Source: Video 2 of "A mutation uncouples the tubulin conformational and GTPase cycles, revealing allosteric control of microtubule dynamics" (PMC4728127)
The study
The authors ask how the shape changes of αβ-tubulin during assembly and GTP hydrolysis affect microtubule growing, shrinking and switching. They use budding yeast (Saccharomyces cerevisiae) tubulin with a point mutation, T238A, at a buried site on helix H7 of β-tubulin, and compare it with wild type in living cells and with purified protein.

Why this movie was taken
It is the mutant half of the live-cell comparison; Video 1 is the wild-type counterpart. The cells carry the tub2-150 allele (T238A in Tub2p, yeast β-tubulin) and express GFP-tagged Tub1p (α-tubulin), so the bright signal is GFP-labelled tubulin, including microtubules. The imaging strains were filmed without the microtubule drug benomyl. Single grey-scale panel, small field with a few cells; images taken every 15 s, 30 frames in the file, so about 7 min if each frame is one time point. Playback is 4 frames/s. No clock or scale bar is visible in the frames supplied.

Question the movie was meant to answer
How do the lengths of microtubules in living cells carrying this β-tubulin mutation behave over time, compared with wild type?

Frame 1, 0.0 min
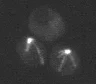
Two of these yeast cells have their microtubules organised from a single hub, the spindle pole body (SPB), which is embedded in the nuclear envelope. γ-Tubulin complexes there anchor minus ends, while plus ends extend outward and gain or lose αβ-tubulin. The intense GFP-Tub1p spot in each cell is probably one SPB, or two close together, with the short, crowded nuclear microtubules unresolved. The fainter arms are most likely cytoplasmic microtubules, which in yeast probe the cortex and help position the nucleus and spindle. One cell has a short and a long arm, and its neighbour has about four, two of them reaching far across the cell. The third cell shows only diffuse signal, presumably unassembled tubulin, with a darker area that may be a vacuole; its microtubules may lie out of focus.

Normally, GTP-tubulin adds at the plus end, hydrolysis follows within the lattice, and loss of the stabilising GTP-rich end triggers catastrophe, then rapid shrinkage until rescue or complete loss. T238A alters a buried contact on β-tubulin's H7, a helix that shifts as tubulin changes shape, so it tests how those changes set growth, shrinkage and switching. Several long arms at once show that the mutant tubulin assembles well, but one frame cannot tell persistent polymers from briefly long ones.

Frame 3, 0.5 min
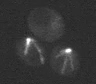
Several mutant microtubules are probably still adding tubulin at their plus ends, and none of the clearly traceable arms collapses. In the cell with two arms, the short one lengthens by about a third over two successive steps, consistent with sustained assembly. If the cell is about 4 µm wide, this is roughly 1 µm/min, an ordinary growth speed for yeast microtubules. Its long partner barely changes, so it may be paused or held at the cortex.

In the neighbour, the two long arms swing toward each other while still reaching far across the cell. They probably pivot about the SPB as their ends slide along the cortex, perhaps by motor pulling or by pushing as they grow. Both look somewhat longer, but tilting into the focal plane could also do that. Its two side arms now appear mostly as one longer arm, so they may have overlapped, or one may have shortened or left focus.

Half a minute without obvious catastrophe is suggestive, but too short to establish unusual stability.

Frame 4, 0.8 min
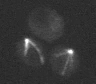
The microtubules that stay traceable mostly hold their length, so assembly and loss are close to balanced for now. In the two-armed cell, the short arm's growth levels off, suggesting a pause or an end near the cortex. Its long partner keeps its far end in place but now follows a smooth bow along the cell's edge. An intact polymer confined or lightly compressed by the cortex would bend like this, though a small tilt into focus could contribute.

In the neighbour, the SPB shifts by a fraction of a micrometre while the ends of the side arm and one long arm stay nearly fixed. The nucleus is probably being moved by forces on its microtubules, and the side arm may have lengthened slightly to span the gap. The other long arm now fades about halfway along. That could be the first catastrophe, since losing roughly 1 µm in 15 s is plausible for shrinkage, but its weakened signal fits equally well with tilting out of focus.

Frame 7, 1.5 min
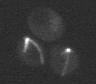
Several mutant microtubules are now probably depolymerising while others in the same cells persist, so T238A has not abolished catastrophe. In the neighbour, the side arm holds its length for one more frame, then its far end draws back toward the SPB in two steps, leaving a little under half. Assuming a 4 µm cell, that is roughly 2.7 µm/min, slightly above the mean 1.9–2.3 µm/min reported for wild-type yeast (PMC9236607, PMC8637541). The long arm that had faded also reduces to a stub over successive frames, which strengthens the case for a catastrophe. Tilting out of focus could exaggerate both losses.

The neighbour's remaining long microtubule still spans the cell, slightly bowed, even as the SPB shifts away from its far end, so it may have grown a little.

In the two-armed cell, the short arm's reach falls by about a third in 15 s, then partly recovers. This need not be a catastrophe and rescue: the remaining shaft brightens as it shortens, so its total GFP-tubulin hardly changes in that step. Tilting, or movement of microtubules within a bundle, explains that at least as well. Its long partner bows further with its end still in place, consistent with a stable polymer held against the cortex.

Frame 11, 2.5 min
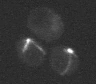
The two-armed cell's long microtubule now appears to be losing tubulin, so its earlier persistence was not permanent stability. It first straightens, then its far end moves along the cell edge toward the SPB in successive steps, leaving roughly 70% of its length. Assuming a 4 µm cell, this averages a little over 1 µm/min, modest for yeast shrinkage. Shortening would release the compression that bowed it, and the end may stay engaged with the cortex as it depolymerises, although tilt could exaggerate the loss. Its short partner fluctuates without net change, so the two plus ends behave independently.

In the neighbour, the long microtubule keeps a similar length but bends more as the SPB shifts toward the cell edge, consistent with an intact polymer under compression. The side-arm remnant vanishes, then short projections appear on either side of the bright spot, possibly regrowth or polymers tilting into view. That spot has elongated and turned, perhaps a short spindle or paired SPBs reorienting.

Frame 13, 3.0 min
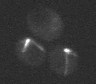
The neighbour's nucleus is probably being shifted by a changing balance of forces from its microtubules. Its SPB moves about half a micrometre toward the tip of one short projection, which disappears as the bright spot reaches it. The projection on the opposite side keeps its tip at the cell edge and spans a longer gap. A shrinking, cortex-held microtubule could be pulling while a growing one pushes, or one of these could act alone.

The same cell's long microtubule straightens with little net length change while its far end slides along the cortex. Its bend therefore relaxes mainly through movement of both ends rather than by subunit loss, making it the most persistent polymer so far.

In the two-armed cell, the long arm swings outward along the cell edge and loses only about a tenth of its length over the half minute, mostly in the second step. That is at most about 1 µm/min on the assumed scale, so its earlier shrinkage has slowed. The short arm holds its length but brightens near the SPB, perhaps from overlapping polymers or nuclear microtubules turning into focus.

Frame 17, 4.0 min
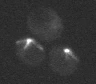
The neighbour's most persistent microtubule probably undergoes catastrophe, showing that its long survival was a delayed loss and not permanent stability. It shortens a little at first, then its free end retreats toward the SPB in every frame, leaving a faint stub about a third of the original length. On the assumed 4 µm scale the retreat is fastest at its start, near 4 µm/min for 15 s, then slows to about 2 µm/min; wild-type yeast averages about 2 µm/min (PMC9236607, PMC8637541). Tilting could exaggerate it, but steady retreat favours depolymerisation. So the mutant lattice can shrink at least briefly at a full pace. The same cell's side microtubule lengthens by roughly a third while pivoting, its tip sliding along the cortex, so its plus end is probably adding tubulin as the other loses it.

In the two-armed cell, a third, faint microtubule extends from the SPB to the cell edge at about 1 µm/min, then levels off. The short arm loses about a quarter, then holds but dims, perhaps because overlapping polymers separate or one depolymerises. The long arm keeps losing tubulin slowly, roughly 15% over the minute or about 0.5 µm/min, so it is shrinking with pauses and not clearly rescued.

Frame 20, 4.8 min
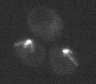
The long arm of the two-armed cell resumes its faster loss of tubulin. It first pivots at constant length, then shortens in two similar steps to about two-thirds. That is roughly 1.6 µm/min on the assumed 4 µm cell, again modest shrinkage. Its tip leaves the cortex and swings inward, as expected if the shrinking plus end loses contact, though tilt could exaggerate the loss. The short arm loses about a quarter in the first 15 s, then holds, while the faint third arm stays at the cell edge and gains at most slightly.

In the neighbour, the side microtubule keeps growing in every frame, gaining a little over 20% at roughly 0.7 µm/min, close to its earlier pace. A short projection now separates from it near the SPB, so part of its earlier width was probably a second polymer. The faint stub shrinks further. Mutant plus ends thus still grow and shrink independently within one cytoplasm.

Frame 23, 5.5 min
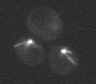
The plus ends mostly shift from net loss or growth toward pause. In the two-armed cell, the long arm stops shrinking and instead swings about 40° outward about the SPB, toward the cortex, with little net length change. It is probably being moved by cortical motors or by nuclear rotation. It also dims, so some tilting out of focus could hide a change in length.

The third arm gains roughly 20%, about 0.5 µm/min on the assumed scale, while its tip stays near the cell edge and the SPB shifts slightly away. Slow assembly there may fill the widening gap. The short arm first extends, then loses about a third over two frames, probably another modest depolymerisation.

In the neighbour, the side microtubule grows slightly for 30 s, then shortens by roughly a tenth near the cortex. Its sustained growth has therefore ended, but that small loss is not yet a clear catastrophe. The short projection persists and the faint stub almost disappears, consistent with near-complete depolymerisation.

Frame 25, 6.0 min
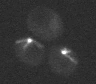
The two-armed cell's short arm has probably been rescued. It lost tubulin in the last interval, but now lengthens over both steps to roughly double, a little over 1 µm/min on the assumed 4 µm scale. Overlap near the SPB may have hidden part of it earlier, and tilt could add to the gain.

The dim long arm also reaches farther again, by about a third as it swings outward toward the cortex, close to 1 µm/min. That could be a rescue after its long shrinkage. Its total GFP signal hardly rises, however, so tilting into the focal plane may account for much of the gain.

The third arm does the opposite, losing about a fifth at roughly 1 µm/min. Its tip first stays near the cell edge as the SPB shifts slightly toward it, then draws inward and swings, which fits slow depolymerisation from a previously cortex-held end.

In the neighbour, the side microtubule loses about a tenth, then holds its length, bending slightly as it pivots outward. Its shaft is brighter while short, so part of the loss may be tilt; it is a small fluctuation, not a full catastrophe. The short projection persists beside another nub at the SPB, possibly a new or tilted polymer, and the faint stub is no longer traceable.

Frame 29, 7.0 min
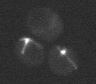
Growth and loss continue side by side at one SPB, so each mutant plus end still switches on its own. In the two-armed cell, which now has three arms, the microtubule pointing away from the neighbour loses about 45% of its length. The loss is fastest mid-interval, near 2 µm/min on the assumed 4 µm scale, then slows, suggesting a pause or rescue. The interior microtubule lengthens by roughly 40% at about 0.5 µm/min, though its brightening suggests that tilting into focus contributes. The microtubule pointing toward the neighbour keeps its tip near the cell edge and gains modestly as the SPB shifts away, probably by slow assembly.

In the neighbour, the side microtubule resumes growth, gaining about 20% mostly in the first 30 s, and slides along the cortex before levelling off. Its short projection disappears while another emerges on the opposite side of the SPB, by new growth or tilting into view.

Over the movie, T238A permits repeated growth, pauses and shrinkage; whether these are slower or rarer than normal requires the wild-type comparison.

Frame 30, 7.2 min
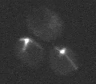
The interior microtubule of the three-armed cell has probably switched from growth to shrinkage. After gaining length over the previous minute, it loses about a quarter in 15 s, roughly 2 µm/min on the assumed 4 µm scale. Its outer part also dims, so tilt out of focus could exaggerate the loss, but a catastrophe at its plus end is the simpler reading. The other two arms from the same SPB nearly hold their lengths, although the one pointing toward the neighbour fades, again showing that switching is local to each end.

In the neighbour, the side microtubule keeps its tip near the cortex and changes little, gaining perhaps 5% as the SPB shifts slightly away. The new short projection persists and pivots outward, which favours a real polymer over flicker.

The movie ends with mutant microtubules still dynamic. The third cell never showed a traceable microtubule, so the evidence comes from only two cells.

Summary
In the two informative cells, microtubules grow from a spindle pole body (SPB) in the nuclear envelope. Their minus ends are probably anchored there, while their plus ends gain or lose GFP-labelled αβ-tubulin. At 0.0 min both cells have arms reaching far across the cytoplasm. By 1.5 min two arms in one cell have shortened or vanished, while the other cell's long arm is bowed against the cortex. That bowed arm then shrinks in steps with pauses, to a little over half its length by 4.0 min and under 40% by about 5 min. It later reaches out again to about 60%, by partial regrowth, tilt into focus or both. The first cell's last original long microtubule lasts about 3 min before retreating to a stub by 4.0 min. A side microtubule in the same cell meanwhile grows, and still spans to the cortex at 5.5 and 7.2 min. Short arms elsewhere regrow, pause and shrink to the end. Each plus end therefore switches largely on its own, while the SPBs shift and the microtubules pivot, probably through cortical pulling or pushing. The third cell shows only diffuse tubulin.

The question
The movie answers it partly. Mutant microtubules stay dynamic: they grow at roughly 0.5–1.4 µm/min and shrink at roughly 0.5–3 µm/min, briefly near 4, assuming a 4 µm cell. These overlap the averages reported for wild-type yeast, 1.1–1.5 µm/min growth and 1.9–2.3 µm/min shrinkage (PMC9236607, PMC8637541). The frames at 0.0, 1.5 and 4.0 min show long survival followed by loss; those at 4.0, 5.5 and 7.2 min show one microtubule growing and then persisting. Damped dynamics are not evident in this clip. In the wild-type clip (Video 1), the four arms I followed persist for about 6 min; three vary by about 20% or less and the fourth, which bends, by up to 40%. Here two long arms fall below 40% of their peak length. Taken alone, the two clips make the mutant look the more changeable, but with so few cells, different fields and tilt out of focus, that cannot be called an effect of T238A. Lengths from many cells are needed.

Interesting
1. One microtubule bows along the cell edge with its tip in place (1.5 min), then straightens as it shortens. It may bear compression while cortically held. I am moderately sure of the bend, less of the force. Laser-severing the microtubule and watching whether it springs straight would test this.

2. Shrinkage is often interrupted, and some tips pause or slide near the cortex before retreating. Cortical dynein or plus-end proteins might slow depolymerisation, adding to any effect of the mutation itself. Bundling could also mimic pauses, since yeast astral microtubules in G1 often bundle (PMC6022761), and some arms here change brightness as they change length. Confidence is low. Tracking tips in 3D with labelled Bim1 or dynein, with and without dynein or its cortical anchor Num1, would separate these.

3. The third cell never shows a bright SPB or microtubule in the frames examined, although diffuse tubulin is visible throughout. Its structures may lie out of focus, or the cell may be unhealthy or unable to assemble microtubules. Focus is my first guess. A z-stack with an SPB marker such as Spc42 and a viability dye would decide.

